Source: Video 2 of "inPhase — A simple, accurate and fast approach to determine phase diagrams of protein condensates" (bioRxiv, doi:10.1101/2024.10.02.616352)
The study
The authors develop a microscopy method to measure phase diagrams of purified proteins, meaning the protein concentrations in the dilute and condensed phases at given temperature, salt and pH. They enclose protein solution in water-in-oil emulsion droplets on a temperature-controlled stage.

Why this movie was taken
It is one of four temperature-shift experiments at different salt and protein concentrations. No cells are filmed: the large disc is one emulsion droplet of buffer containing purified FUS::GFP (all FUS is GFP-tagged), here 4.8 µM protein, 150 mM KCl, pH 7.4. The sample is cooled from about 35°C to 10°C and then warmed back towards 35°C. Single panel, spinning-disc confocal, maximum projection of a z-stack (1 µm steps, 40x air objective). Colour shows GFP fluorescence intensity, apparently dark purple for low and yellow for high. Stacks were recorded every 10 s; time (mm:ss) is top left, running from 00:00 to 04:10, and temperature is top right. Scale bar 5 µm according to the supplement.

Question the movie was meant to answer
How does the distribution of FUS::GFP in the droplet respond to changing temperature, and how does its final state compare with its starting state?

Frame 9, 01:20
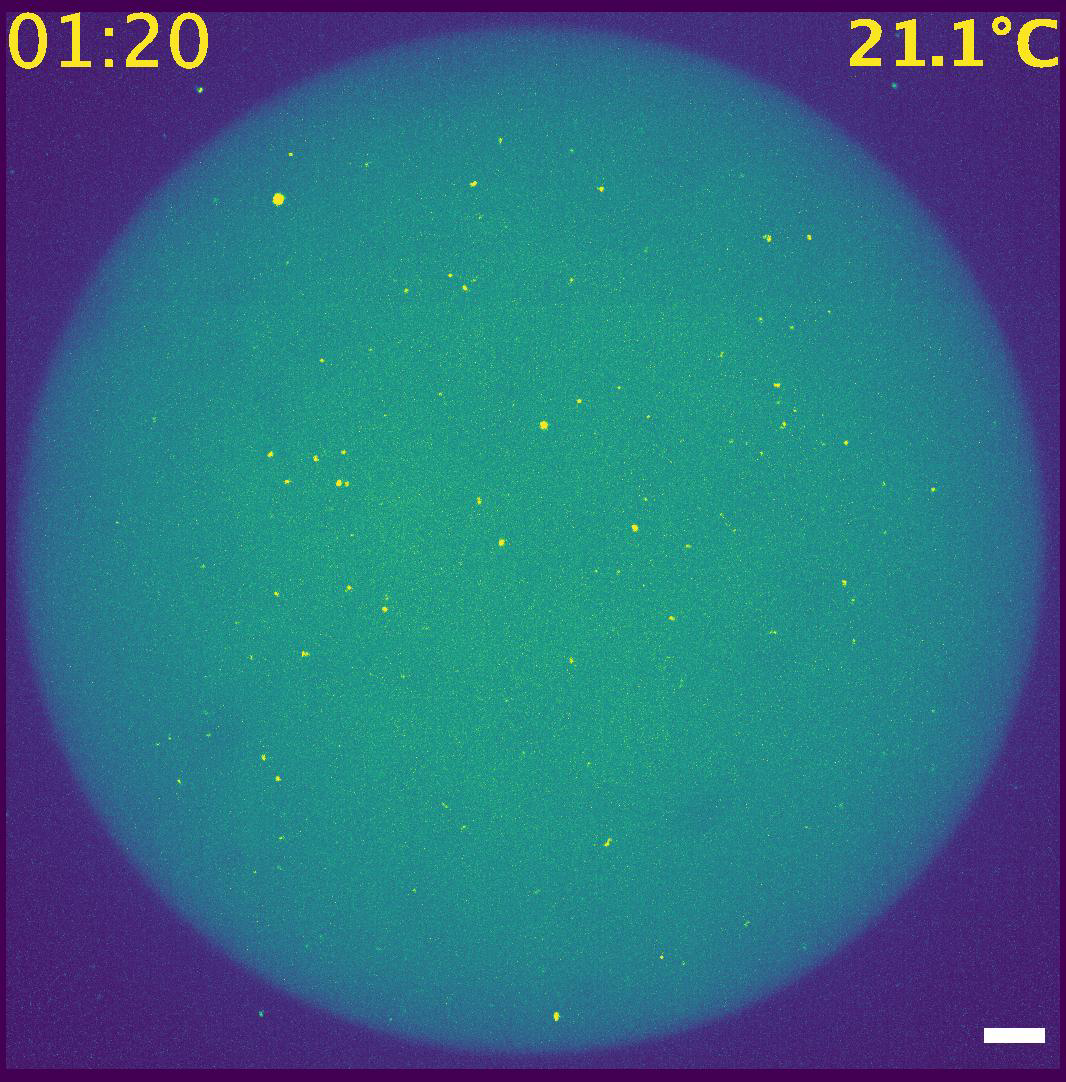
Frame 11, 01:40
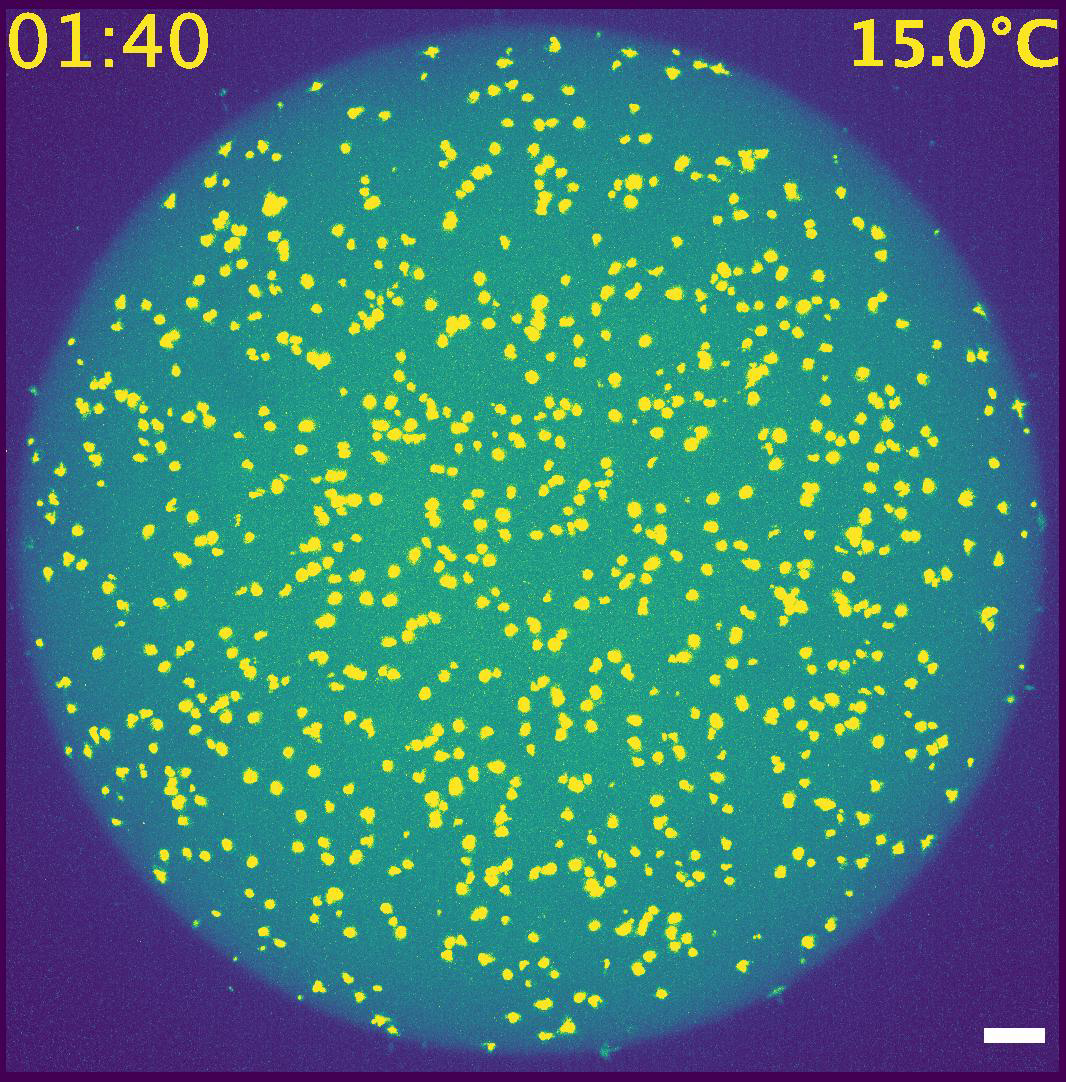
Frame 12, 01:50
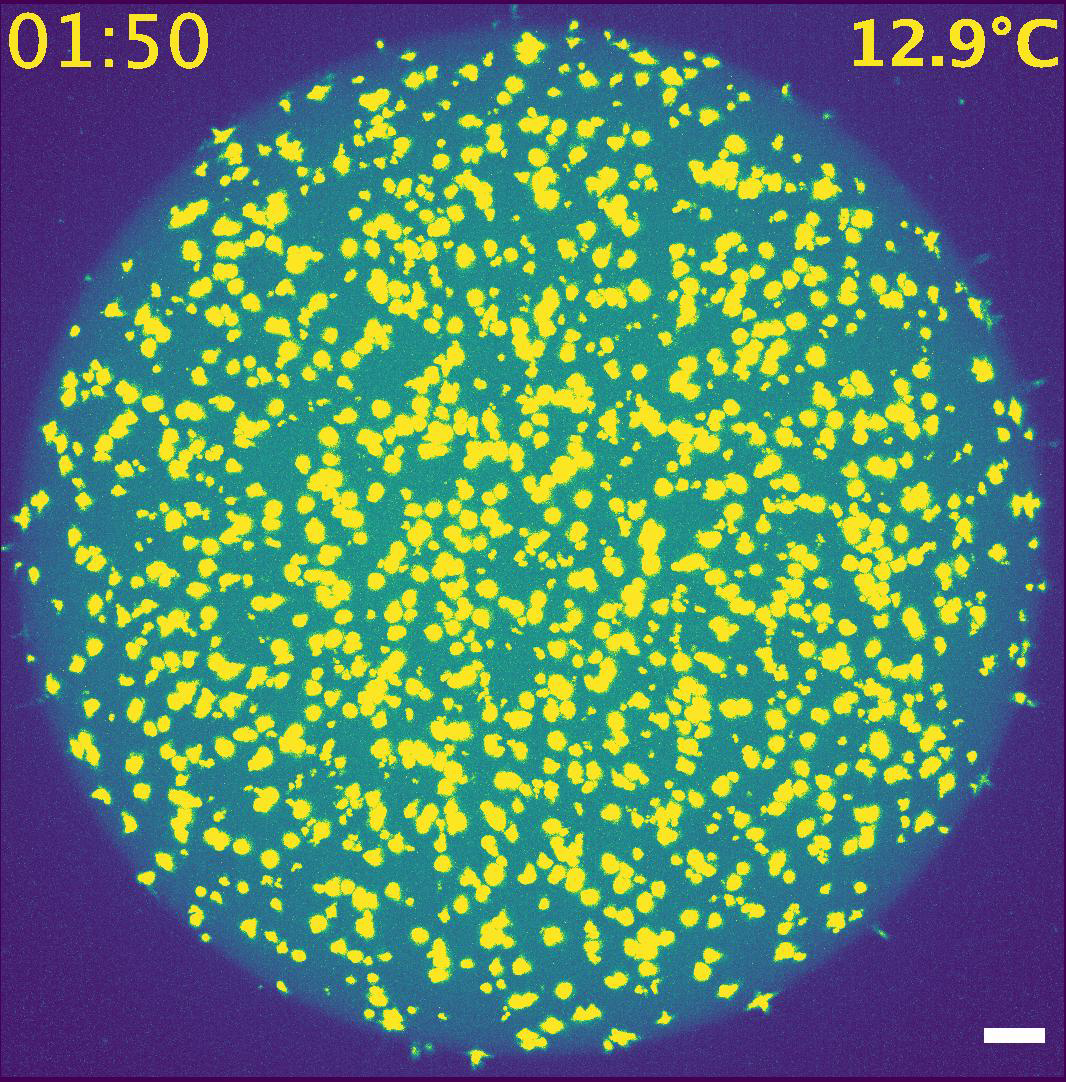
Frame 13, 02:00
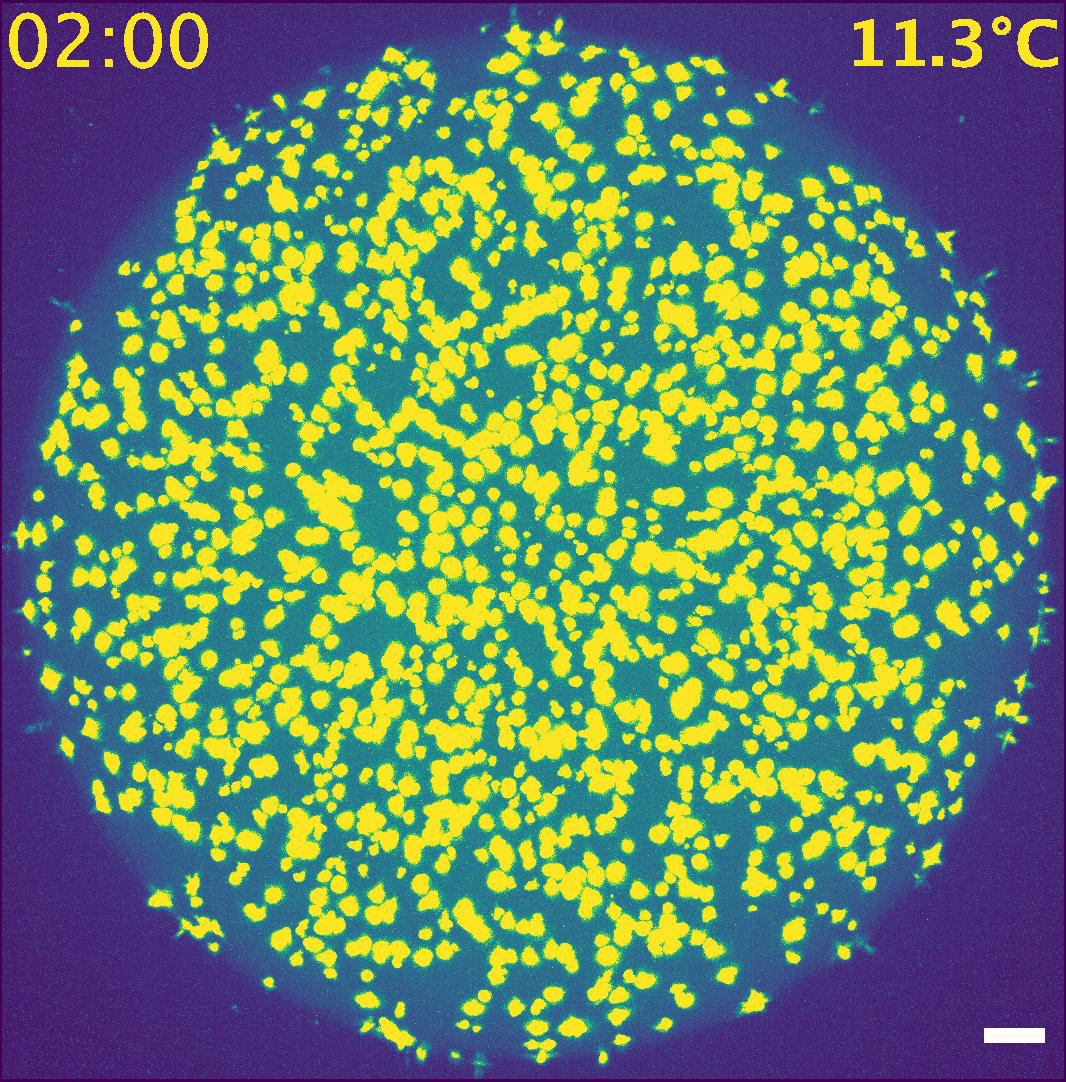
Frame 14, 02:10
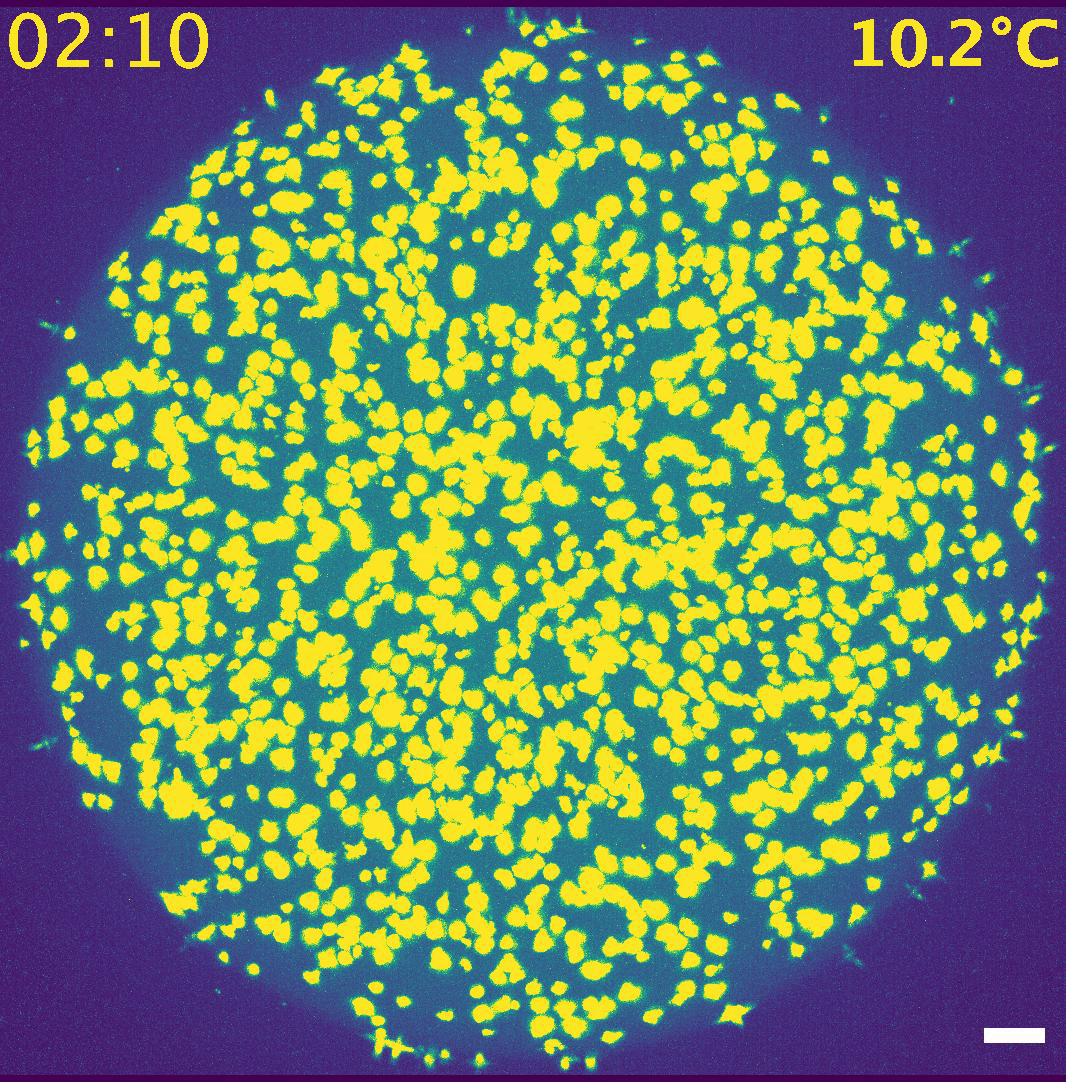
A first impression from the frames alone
Assembly state depends on thermal history. Seen in frames: about 90 small assemblies at 21.1°C on cooling (frame 9), but over 900 larger drops at 21.6°C on warming (frame 22). Near 18°C there are sparse specks on cooling (frame 10) and a crowded droplet on warming (frame 21). Established: condensation needs nucleation and dissolution does not, so a loop is expected if cooling outruns nucleation. Inference: the visible onset at 17.6-15°C is then a kinetic limit colder than the true boundary. Slow dissolution or a sample lagging behind the thermometer would open the loop in the same direction, so the movie gives no single phase boundary.

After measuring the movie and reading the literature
Protein drops form late when cooled
At the same displayed temperature a droplet of FUS protein holds fewer and smaller condensates while being cooled than while being rewarmed, in all four movies near the onset, probably because condensates appear late on cooling and also clear late on warming, and not because the sample lags behind the thermometer.

What could not be tested comes first: these movies have one ramp, no holds and one droplet per condition, so the cause of the loop is inferred.

The loop itself is real. At 21.1°C on cooling this droplet shows 87 spots; at 21.6°C on warming it shows 1139. Near 18°C the pair is 240 and 1701, against 8 before cooling. Stricter counting and crops agree. At 10% bright area the loop is present in 4 of 4 movies, 2.0-6.2°C wide; at 30% area Video 4 reverses. The dilute signal loops more narrowly, so drop number exaggerates the difference in condensed mass.

The first reader left open late nucleation, slow dissolution and a sample lagging behind the thermometer. Uncondensed FUS::GFP brightens on cooling, so clear frames act as a thermometer inside the sample. Fits over both branches give no positive lag in 4 of 4 movies (-1.8 to -4.2 s), whereas closing the loop here needs about 6-16 s. Cooling-only fits are broader and reach +1.0 s in Video 3. Lag alone is unlikely.

The published boundary separates the branches. On cooling, bright area reaches a tenth of its maximum 9-19 s after crossing; on warming it falls to a tenth 0.3-9 s after. Against the temperature where the binodal itself would give a tenth, cooling is displaced by 2.0-5.3°C and warming by 0.9-3.9°C, cooling more in 4 of 4 (hand calculation). In this movie the two are -5.2 and +3.9°C, so both matter. Evidence against a mainly cooling delay: spot number clears later than it appears in 4 of 4, and Fig. 3b keeps about 39% of plateau volume at 25.2°C on warming. That the cooling delay is nucleation fits the jump from 1 to 980 spots in one frame interval in Video 4, but was not tested.

Videos 3 and 4 end at 4 and 0 spots and still loop, so permanent aggregates are not required.

The paper plots these data against time in Fig. 3b and reports good agreement with binodals mostly measured on stepwise warming; I found no discussion of hysteresis. The nearest opened work is poly-rA RNA in microdroplets (PMC13159163); γD-crystallin also forms more slowly than it dissolves (PMC7566631). This is an ordinary kinetic loop and a caution: in these four movies a fast cooling ramp reads the boundary about 2-6°C too cold. Ramp-rate series with holds would settle the split.

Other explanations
1. Sample lagging behind the thermometer. GFP brightness in clear frames gives best lags over both branches of -1.8, -3.8, -4.2 and -2.7 s (Videos 1-4), i.e. none positive in 4 of 4; step-bleach fits -1.3 to -3.5 s. Against this: cooling-only fits are broad (-7.7 to +1.0 s, Video 3 at +1.0), so a lag of a few seconds is not excluded by them alone. Closing the loop needs 5.8-16 s here, 3.5-9 in Video 1, 3.9-10.8 in Video 3, 0-7.8 in Video 4. A fixed +8 to +10 s fits worse in 4 of 4. Sole cause: 0.05.
2. Slow dissolution as the larger cause. For: 845 spots at 25.2°C here, above the boundary; late clearing of number in 4 of 4; Fig. 3b warming tail. Diffusion of micrometre drops with millimolar interiors could take tens of seconds (estimate, not measured). Against: bulk area is gone within 0-9 s of the boundary. 0.3.
3. Saturated display, halo and projection. Inflate area and number, since the dilute-signal loop is narrower; cannot make 1 vs 980 spots. Sole cause 0.05.
4. Coarsening or settling in the cold. May explain the reversed Video 4 loop at high coverage; not the late onset.
5. Permanent aggregates. Raise the warming count here and in Video 1 (142 and 186 spots at end, vs 8 and 3), but Videos 3 and 4 end at 4 and 0 and still loop.

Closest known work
Nearest opened: PMC13159163 (passages), poly-rA RNA in microdroplets over heating-cooling cycles, with supercooling and nucleation rates. Same: undercooled onset, droplets, known binodal. Differs: RNA, 0.5-1 K/min, nucleation theory fitted.
PMC7566631 (passages): γD-crystallin pressure jumps; formation about 0.2 per s with nucleation and growth, dissolution about 3.5 per s without. Same asymmetry; other protein and trigger.
PMC8811844 (passages): thermal-history-dependent FUS LC condensates, one state kinetically trapped. Different material state, not a ramp loop.
PMC11116469 (passages): mesoscale FUS clusters in sub-saturated solution; bears on early specks only.
PMC8302766 (abstract only): multi-step nucleation of a prion-like domain.
PMC6799979: recalled lead on hysteretic IDPs, could not be opened.
Left as new: only the size of the loop for full-length FUS::GFP at four salt/protein pairs, and the brightness test against thermal lag.

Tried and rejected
One common thermal lag: the value needed changes with area level in all movies and brightness does not support it. Bright area as mass: rejected at high coverage. Dilute signal at high coverage: the mask fails in Videos 1, 3 and 4 (values above 200), and in Video 1 it even runs the wrong way at 15°C (9% at 15.7°C cooling, 2.5% at 14.9°C warming, a check, few valid pixels). Absolute match to equilibrium: depletion too small by about half. My first reading that the loop is almost wholly a cooling delay: narrowed, because equilibrium-referenced shifts here are -5.2 and +3.9°C and spot number clears late. Video 3 bright area used cut-off 225, not 200, in checks. The movie's 5 µm bar and the figure's 50 µm bar give droplet sizes differing about two-fold (rough), so no number densities are claimed.

